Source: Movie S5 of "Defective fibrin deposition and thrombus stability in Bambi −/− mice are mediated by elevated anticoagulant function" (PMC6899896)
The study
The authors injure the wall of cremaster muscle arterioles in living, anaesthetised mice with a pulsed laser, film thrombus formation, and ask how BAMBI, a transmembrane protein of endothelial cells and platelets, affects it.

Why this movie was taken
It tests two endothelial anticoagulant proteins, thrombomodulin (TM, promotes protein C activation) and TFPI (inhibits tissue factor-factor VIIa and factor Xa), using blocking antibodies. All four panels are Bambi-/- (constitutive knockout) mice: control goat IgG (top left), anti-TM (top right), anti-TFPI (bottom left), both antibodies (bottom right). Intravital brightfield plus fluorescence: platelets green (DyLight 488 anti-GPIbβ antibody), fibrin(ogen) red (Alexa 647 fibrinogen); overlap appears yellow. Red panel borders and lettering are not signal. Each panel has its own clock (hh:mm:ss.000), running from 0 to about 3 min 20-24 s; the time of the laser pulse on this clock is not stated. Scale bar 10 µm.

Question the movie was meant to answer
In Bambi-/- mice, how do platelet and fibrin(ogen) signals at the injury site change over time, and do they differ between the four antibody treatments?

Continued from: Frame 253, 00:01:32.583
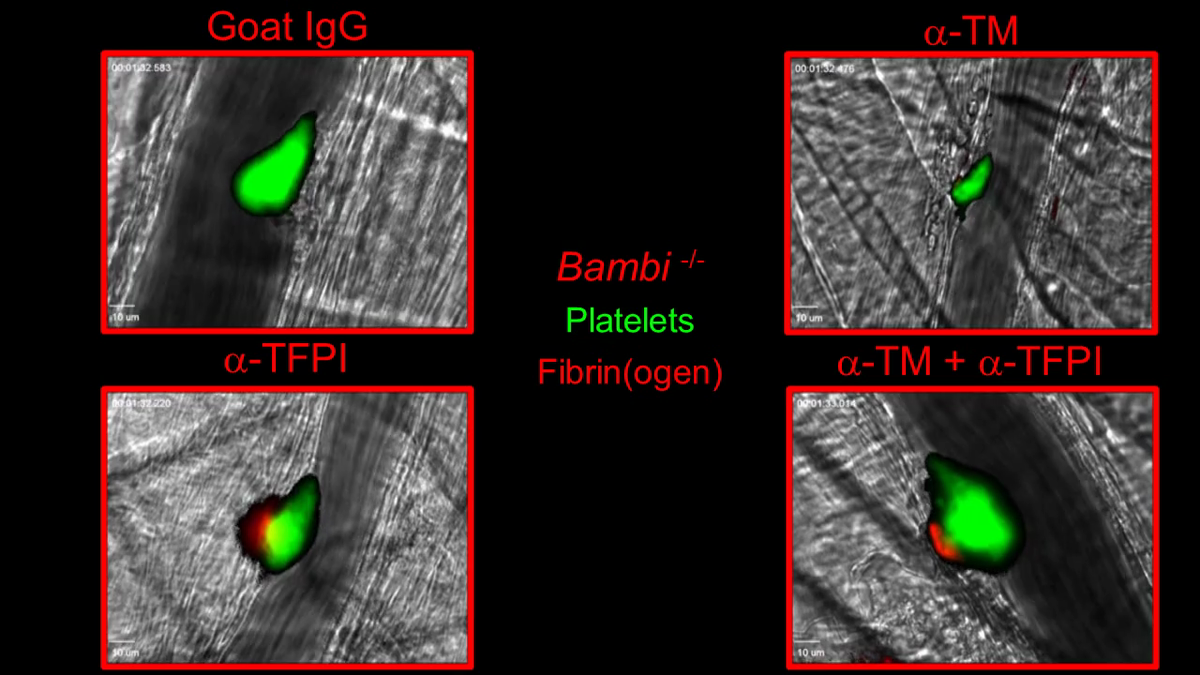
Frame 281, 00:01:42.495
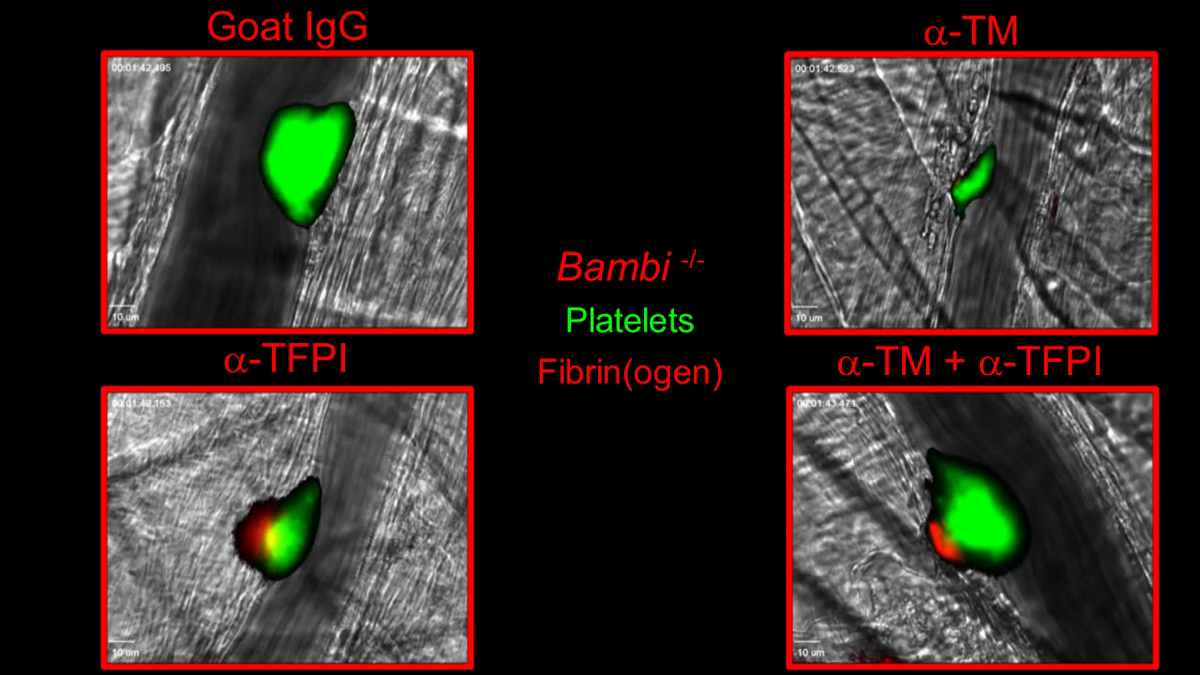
The fourth IgG thrombus is recruiting platelets and being reshaped by flow at the same time. It lengthens only slightly, to just over 50 µm, but widens to nearly 40 µm, so its area grows by about 70%. Its luminal bulge moves along the wall toward the narrow end and spreads against the vessel margin, while the opposite end tapers to a point at the injury. Part of this shift is tissue movement, but the change in shape is real. Drag on a soft platelet mass, probably directed downstream, plus continued recruitment would explain it. There is no loss yet, and still no visible fibrin(ogen). A similar shift preceded the third embolisation, so this attachment may also be at risk.

The other injuries change more slowly. The doubly blocked thrombus gains about a tenth in platelet area and over a third in wall-side fibrin(ogen) signal, so deposition there is continuing. The anti-TFPI platelets end where they began after fine tips lengthen and are lost within seconds, while their fibrin(ogen) still rises. This suggests weakly bound edges around stable bodies. The anti-TM strip regains a little platelet area, and the hint of fibrin(ogen) on its wall side persists and strengthens.

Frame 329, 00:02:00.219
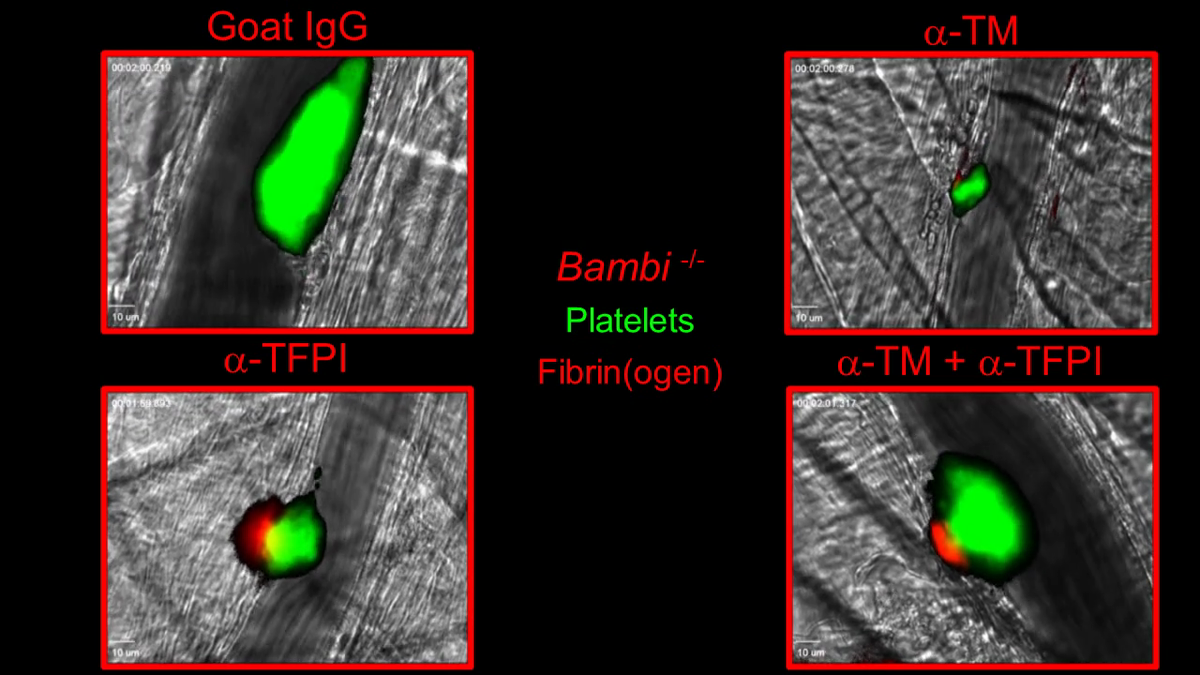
The fourth IgG thrombus has not embolised; it keeps recruiting platelets as flow draws them along the wall. It lengthens steadily from about 50 to at least 80 µm and runs out of view, while its blunt end stays near the injury. Having passed the roughly 60 µm at which its predecessor detached, it shows that length alone does not set failure. Its elongated shape may reduce drag, or its wall bonds may be stronger, still without visible fibrin(ogen).

The anti-TM strip lengthens, then loses its luminal end in about a second near 112 s, leaving a stub of about 25 µm. Its wall-side fibrin(ogen) strengthens about fourfold into a small but clear patch, so wall-side fibrin(ogen) is not exclusive to TFPI blockade. The retained stub is the part that borders it.

The anti-TFPI thrombus loses its fine tip, leaving only small fragments beside a rounder body. The double-block thrombus gains about a fifth in platelet area. Both also gain more than a third in fibrin(ogen) signal, so deposition is still under way at these injuries and thrombin is probably still being made there.

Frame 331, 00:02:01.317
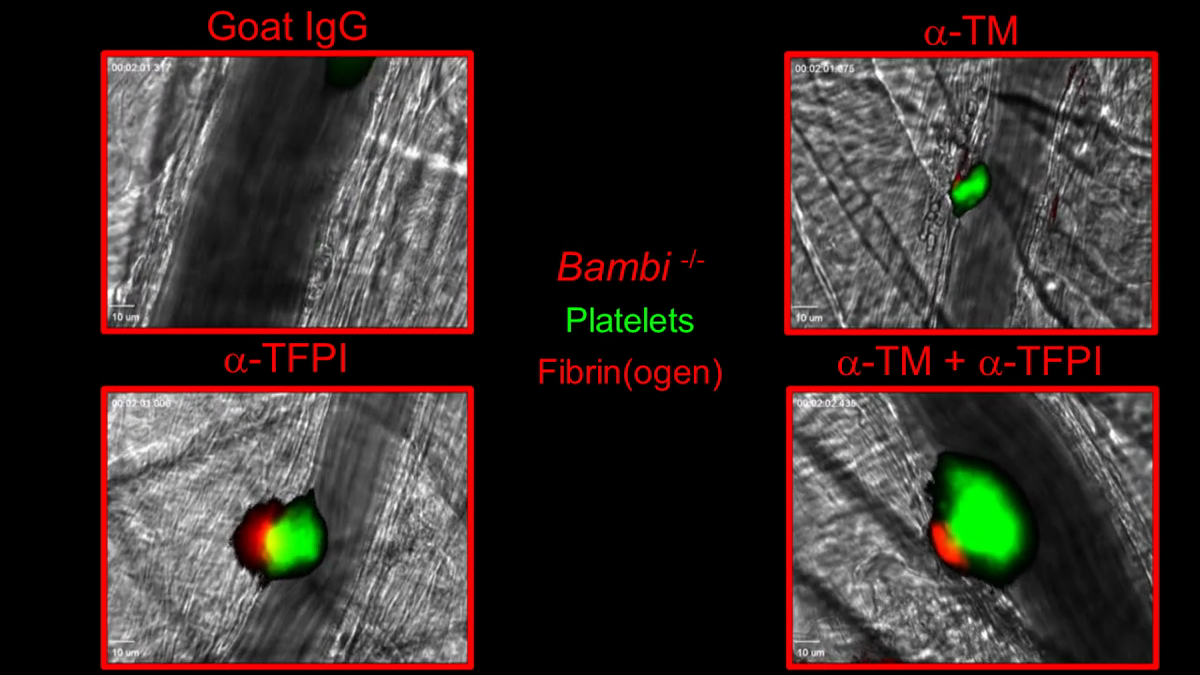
The IgG thrombus embolises for the fourth time. In about 1.1 s a platelet mass at least 80 µm long leaves the injury, and the roughened wall, still in focus, keeps no detectable platelets or fibrin(ogen). A dim, rounded platelet mass remains at the far edge of view, on the side where the tail had extended and slightly off the wall. It is probably the embolus's trailing end, which supports that direction as downstream. Freely carried platelets should clear the view much faster, so it may be slowed or still tethered out of sight.

The elongated shape, or any stronger wall bonds I proposed, only delayed failure. Losses at roughly 28, 42, 75 and 121 s come further apart and mostly involve larger thrombi, so anchorage may be improving, but growing drag still overcomes it.

The other three thrombi barely change: all keep their platelet bodies and their wall-side fibrin(ogen), which is only a small patch in the anti-TM vessel.

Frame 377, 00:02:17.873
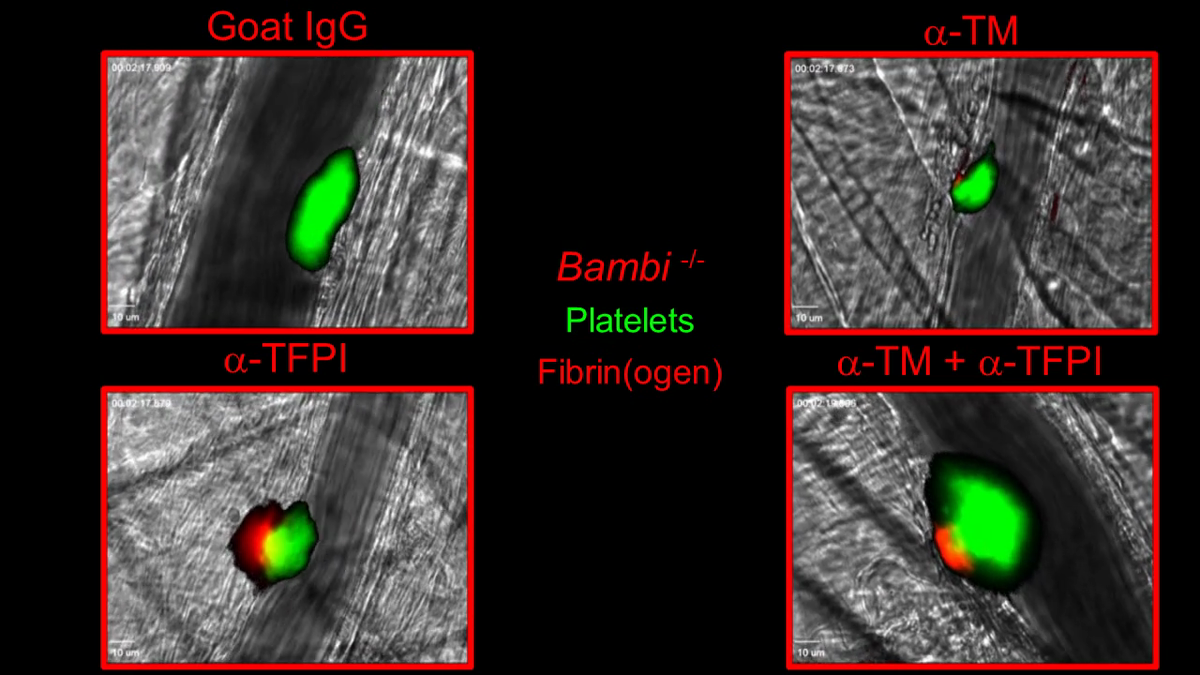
The IgG injury starts a fifth thrombus almost at once, so the wall stays strongly thrombogenic. The last embolus has cleared by about 122.5 s, and roughly 3 s later platelets line the bare wall again. The body brightens and thickens, while a separate small cluster appears further along the wall and joins it by a thin neck. Platelets or activators carried from the main mass may seed this cluster. Near 137 s the tail and cluster disappear within about a second but the roughly 50 µm body remains, so this time the weak neck fails before the wall attachment. No fibrin(ogen) is visible there.

The anti-TFPI platelets stretch along the lumen and then shed over 40% of their area in one capture, leaving a smaller, dimmer body against a fibrin(ogen) zone that does not shrink. Loss confined to the luminal side fits fibrin anchoring only the platelets near it. The anti-TM stub regrows by about half, and its small wall-side fibrin(ogen) patch brightens, so such signal is not exclusive to TFPI blockade. The doubly blocked thrombus gains about a tenth more platelet area and slightly more fibrin(ogen).

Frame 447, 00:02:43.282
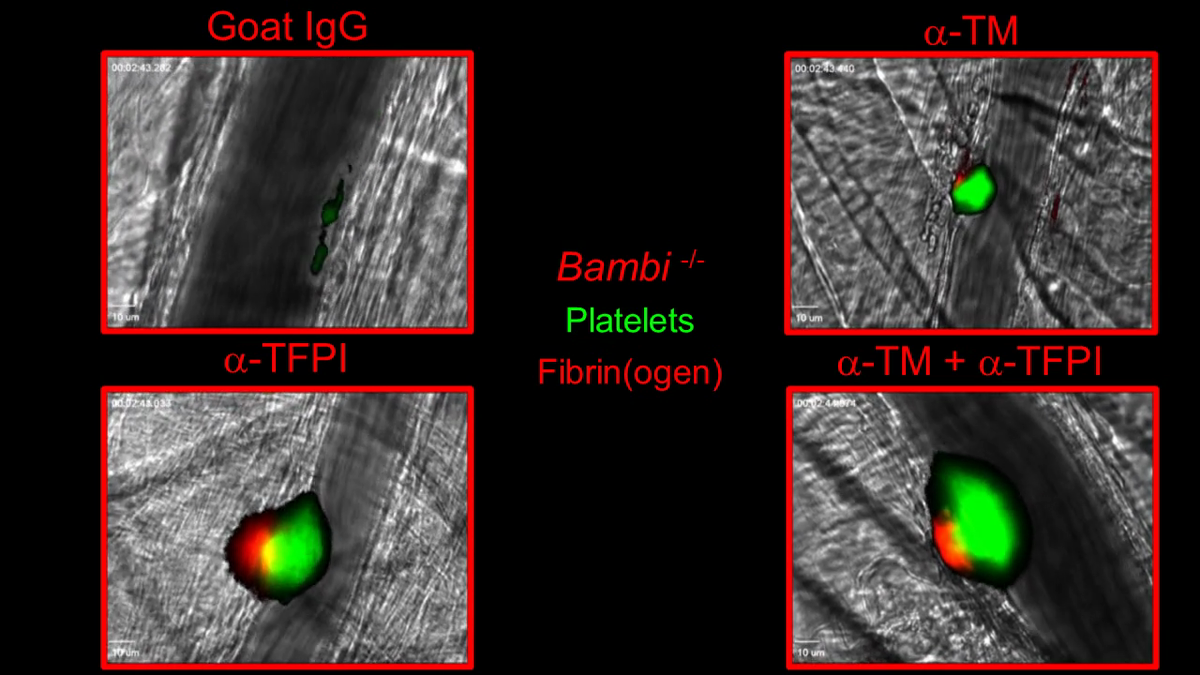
The IgG wall keeps recruiting platelets but cannot hold them, and the fifth and sixth thrombi both embolise. The fifth grows to nearly 60 µm, then vanishes within about a second near 145 s. By about 149 s two clusters re-form, and they join into a narrow chain some 70 µm long. That chain is lost whole at about 158 s, and faint clusters mark a seventh attempt by 163 s. The losses now come closer together and take less mass, so my suggestion that anchorage was improving looks wrong. Fibrin(ogen) is still not visible there.

The anti-TFPI thrombus regains platelets steadily on its luminal side and pushes further into the vessel, while its fibrin(ogen) zone expands slowly. A stable base probably lets it rebuild after shedding.

The anti-TM thrombus sends out a thin tip and loses it at about 151 s, but its compact body persists. Its wall-side fibrin(ogen) signal doubles, though the patch stays small, so fibrin is probably accumulating here too, more slowly than with TFPI blocked. The doubly blocked thrombus peaks at about 142 s and then loses roughly a sixth of its platelet area through compaction or shedding, keeping its fibrin(ogen) border.

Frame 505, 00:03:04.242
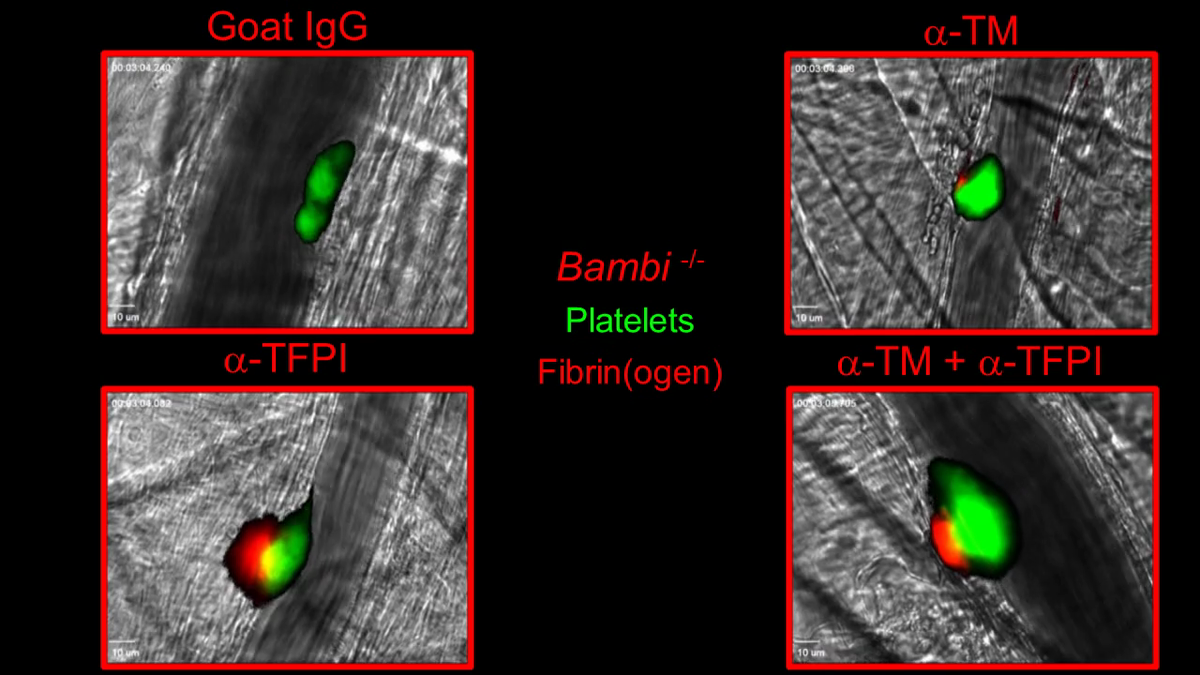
The IgG injury repeats its cycle of recruitment and loss, so its wall stays thrombogenic but does not secure the platelets. The seventh thrombus thickens from faint clusters, and its bright head bulges into the lumen. At about 174 s that head is drawn off the wall and trails a thin platelet strand back to the injury; one capture later, at about 175 s, everything is gone. The strand suggests the weak link is at the wall. Platelets return by about 180 s, and the eighth thrombus is now about 45 µm long. Without visible fibrin(ogen), growth into flow probably still raises drag faster than wall bonds mature.

The anti-TFPI thrombus gives back its recent gain. Its luminal platelets stretch along the vessel and are lost in steps between about 172 and 184 s, so shedding contributes. Its fibrin(ogen) zone and the platelets overlapping it persist, again suggesting a retained core beneath a loose shell.

The doubly blocked body also loses its tapered end at about 175 s, with its fibrin(ogen) unchanged. The anti-TM body does the opposite: its platelet area grows by about half, beside a wall-side fibrin(ogen) patch that stays small but is sustained, so slow anchoring is possible there.

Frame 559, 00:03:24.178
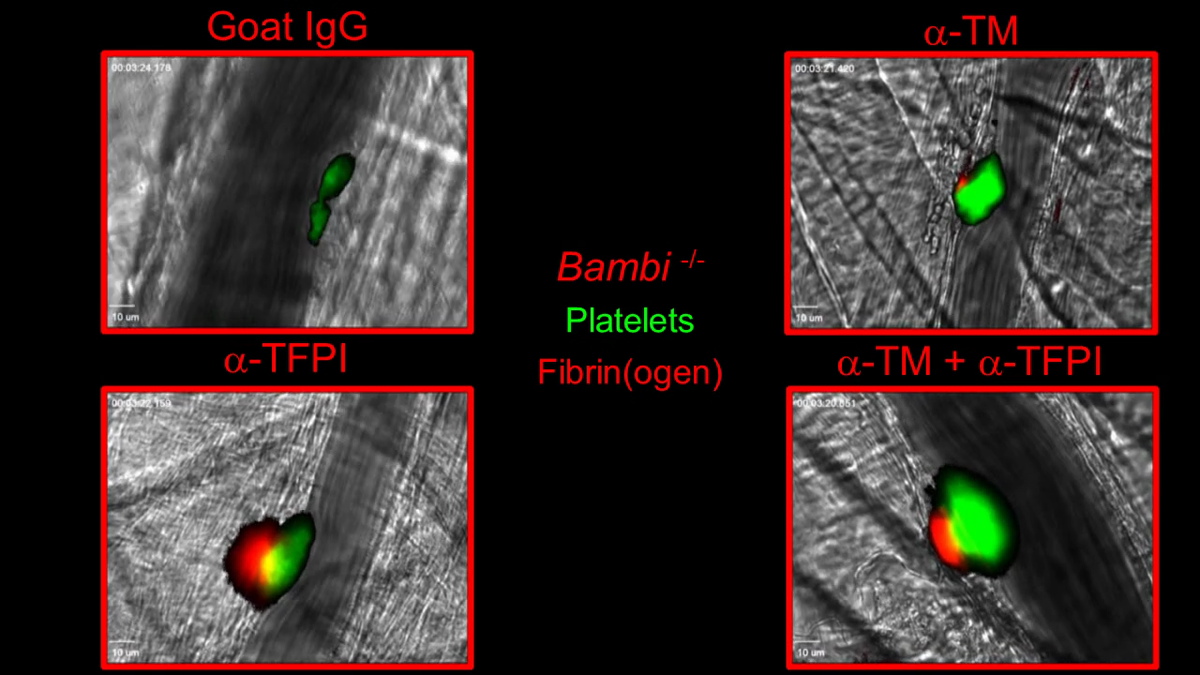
The IgG injury ends the movie still recruiting platelets and failing to hold them. Its eighth thrombus grows from about 45 to 65 µm, with a broad head in the lumen, and is gone by about 197.5 s from a wall still in focus. Two faint clusters appear by 201 s and now join through a thin neck; defocus may add to their dimness. This loss was large, so I was wrong that the later losses were trending smaller.

The anti-TFPI thrombus sheds its fine tip by about 191 s and keeps a blunt body on a fibrin(ogen) base that now barely grows. The doubly blocked body loses about a tenth of its platelet area. The anti-TM body lengthens into the lumen until about 199 s, sheds that end and still finishes near the size of the anti-TFPI body, beside a small, steady fibrin(ogen) patch.

Overall, extensive wall-side fibrin(ogen) appears only with TFPI blocked, a small patch forms with anti-TM alone, and none is seen at the IgG injury; adding anti-TM to anti-TFPI gives no obvious further fibrin(ogen). That fits TFPI restraining tissue factor and fibrin helping anchorage, but single vessels of unequal calibre cannot prove it, and without wild-type mice BAMBI's role stays untested here.

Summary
Laser injury exposes the arteriole wall, where adhesion and early thrombin recruit platelets while flow strips them away. Tissue factor drives fibrin formation, and TFPI and thrombomodulin restrain it. Platelets appeared first, at about 15-25 s depending on the vessel.

The IgG injury repeatedly built thrombi and lost them, with near-complete losses around 28, 42, 75, 121, 145, 158, 175 and 197 s. It was restarting at 204 s, so the wall stayed thrombogenic but anchored platelets poorly.

The anti-TFPI thrombus gained wall-side fibrin(ogen) from about 34 s, and that zone grew steadily before slowing after about 165 s. Its luminal platelets grew and shed over this persistent base.

The doubly blocked thrombus kept a large platelet body after early shedding, doubled in area between about 65 and 140 s, then lost about 40%. Its fibrin(ogen) became visible at about 62-66 s and grew to the end; a sudden jump at about 88 s is probably a focus or detection change. The anti-TM thrombus was trimmed at about 88 and 112 s, then regrew to its largest size beside a small fibrin(ogen) patch that strengthened from about 92 s.

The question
Partly answered. Platelet signal cycled between large and absent with IgG, reaching the largest areas of all, about 1,900 µm². It persisted in the other three vessels, largest under double block; anti-TM and anti-TFPI bodies ended at similar size, about 350-380 µm². Fibrin(ogen) was undetected at the IgG injury. At the end it covered about 40 µm² with anti-TM, 320 µm² with double block and 525 µm² with anti-TFPI. Double blockade produced no obvious extra fibrin(ogen). Its signal appeared later than with anti-TFPI alone, but its detection before 88 s is uncertain.

This fits TFPI as the main brake on fibrin here, and in wild-type mice blocking TFPI also greatly increases fibrin in this model (PMC11809661). However, there is one vessel per treatment, calibres differ, injury severity and pulse time are unknown, and the signals saturate. BAMBI's effect is untested here. In the companion wild-type movie the IgG vessel also shed one large thrombus, then rebuilt with patchy wall-side fibrin(ogen), so embolisation alone does not mark the knockout.

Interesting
First, IgG thrombi repeatedly detached almost whole, sliding off the injury (about 42 s) or trailing a thin strand from it (about 174 s), and left no visible platelets on the wall. Platelet-platelet bonds may outlast platelet-wall bonds. Reduced thrombin and fibrin have been linked to more embolisation in this model (PMC11809661). I am confident of the cycling, less so of the cause. Measuring shear, and comparing TFPI blockade with and without hirudin in matched vessels, would test whether fibrin anchors thrombi.

Second, fibrin(ogen) built up mainly in and beside the wall, overlapping only the nearest platelets. This suggests thrombin made by wall tissue factor. The location is clear, but leakage or platelet-bound fibrinogen could contribute. A fibrin-specific antibody, labelled dextran and tissue factor inhibition would separate these.

Third, the doubly blocked thrombus kept its broad head from about 40 to 65 s, and the anti-TM thrombus stayed put until about 88 s, with little or no visible fibrin(ogen). Platelet activation, low drag or a better-gripping injury may anchor them, or fibrin may lie below detection, which the jump at 88 s makes plausible for double block. I am moderately sure of the timing and unsure of the mechanism. P-selectin imaging with sensitive fibrin detection, with and without thrombin or integrin αIIbβ3 inhibition, would help.

